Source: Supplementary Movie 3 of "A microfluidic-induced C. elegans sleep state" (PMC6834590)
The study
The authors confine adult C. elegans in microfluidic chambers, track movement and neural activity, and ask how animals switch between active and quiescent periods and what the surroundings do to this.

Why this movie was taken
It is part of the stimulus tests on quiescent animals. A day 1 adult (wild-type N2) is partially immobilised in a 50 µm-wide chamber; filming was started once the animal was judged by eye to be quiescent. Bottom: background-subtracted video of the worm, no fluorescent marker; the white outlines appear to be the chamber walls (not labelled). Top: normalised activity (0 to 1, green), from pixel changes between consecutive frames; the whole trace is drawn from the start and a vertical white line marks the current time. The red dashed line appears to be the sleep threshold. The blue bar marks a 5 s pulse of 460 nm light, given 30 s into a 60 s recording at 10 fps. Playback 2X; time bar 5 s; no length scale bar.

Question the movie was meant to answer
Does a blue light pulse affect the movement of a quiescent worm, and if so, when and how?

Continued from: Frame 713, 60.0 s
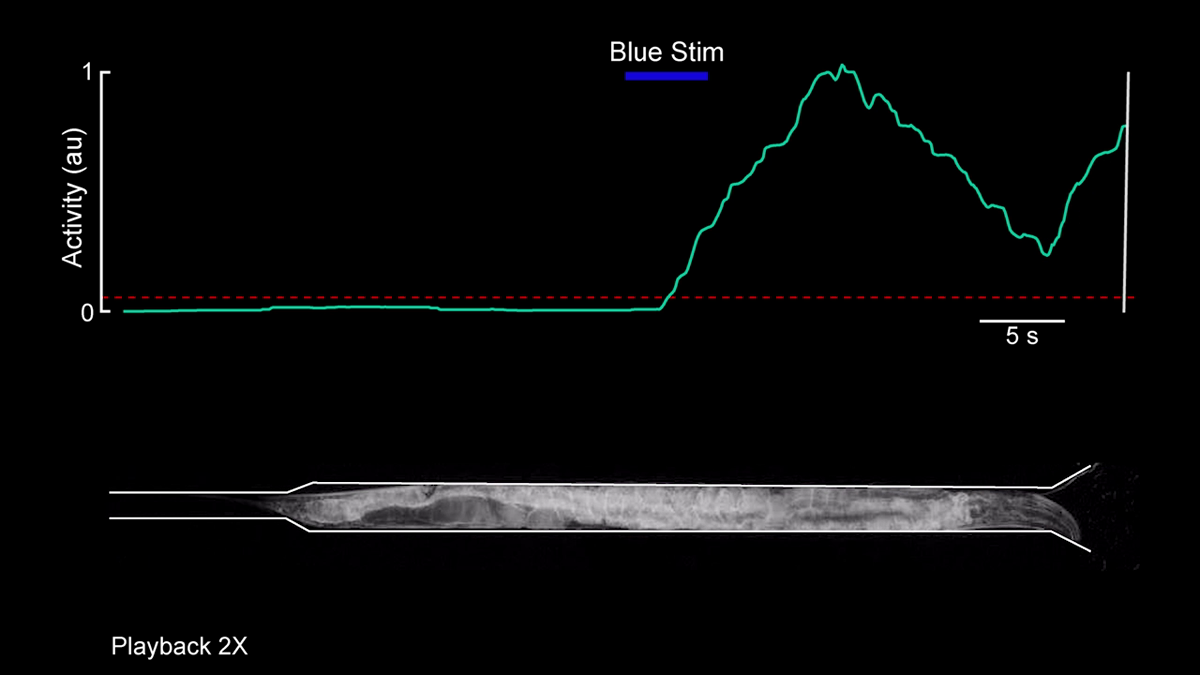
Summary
Body-wall muscles on opposite sides bend the worm by contracting in alternation, driven by motor neurons. In other work, sleep neurons can quiet this circuit, while light drives escape mainly through LITE-1, chiefly in the interneuron AVG (PMC12135013). Neither neurons nor receptors were observed here.

For about 32 s the head and trunk held one posture, with activity below the probable sleep threshold; only the tail made small twitches, the clearest near 9 and 13 s. Light came on at 30 s, and activity turned up about 2 s later. By 34.4 s the head had swung across the opening and the rear of the body was moving headward. Head bending continued after light-off at 35 s, with repeated reversals until 41.1 s. The head then held one bend while the posterior body bent from wall to wall in separate bouts. Throughout, the posterior and mid-trunk crept headward, about 40 µm by 39.8 s and 50 to 55 µm by 55 s, while the pharynx stayed within about 15 µm of its starting place, so the front trunk shortened. Movement weakened by 54.6 s, then picked up: the trunk slid part of the way back and the head made a full swing by 58.7 s. Activity probably averages over about 10 s, so its peak near 43 s lags behind the movement.

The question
Yes: in this worm, whole-body movement began during the blue pulse, about 2 s after onset, and outlasted it by 25 s. It took the form of alternating head bends, then posterior bends, with a headward shift of the rear of the body, in bouts. The 0.0 s frame, with the nearly flat trace to 30 s, shows the quiet baseline; 34.4 s shows the first head reversal with the light still on; 41.1, 51.2 and 60.0 s show persistence.

The movie answers partly. Timing against a quiet baseline strongly favours evoked arousal. However, in another movie of this study a worm in a small chamber woke without any stimulus after nearly a minute of quiescence, so one trial without a no-light control cannot exclude spontaneous waking. Reversibility fits sleep, yet does not prove the worm slept.

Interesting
First, movement outlasted the light about five-fold and picked up again after a lull. This could reflect a lasting aroused state, perhaps maintained by neuropeptides, rather than a prolonged sensory signal. I am moderately sure of persistence, but not of its cause. Imaging sensory and command neurons together after pulses of different lengths, in wild-type, lite-1 and gur-3 animals, would separate these, with unsmoothed activity to time the bouts.

Second, from about 41 to 57 s the head held one bend while the posterior body moved. Head and posterior motor circuits may be uncoupled by confinement, which could disturb the proprioceptive signals that link them. The separation is clear; the mechanism is a guess. Motor neuron calcium imaging in chambers of different widths would test it.

Third, the rear half moved headward almost as a block and kept most of that gain through pauses, while the distance from pharynx to mid-trunk shrank by about a quarter at its greatest. Forward drive against a head braced in the opening could do this, as could sustained contraction of anterior muscle pulling the rear forward. The shift is clear, though internal organs may slide somewhat within the body wall; the cause is a guess. Tracking labelled muscle nuclei, with calcium imaging of forward and backward command interneurons, would distinguish them.

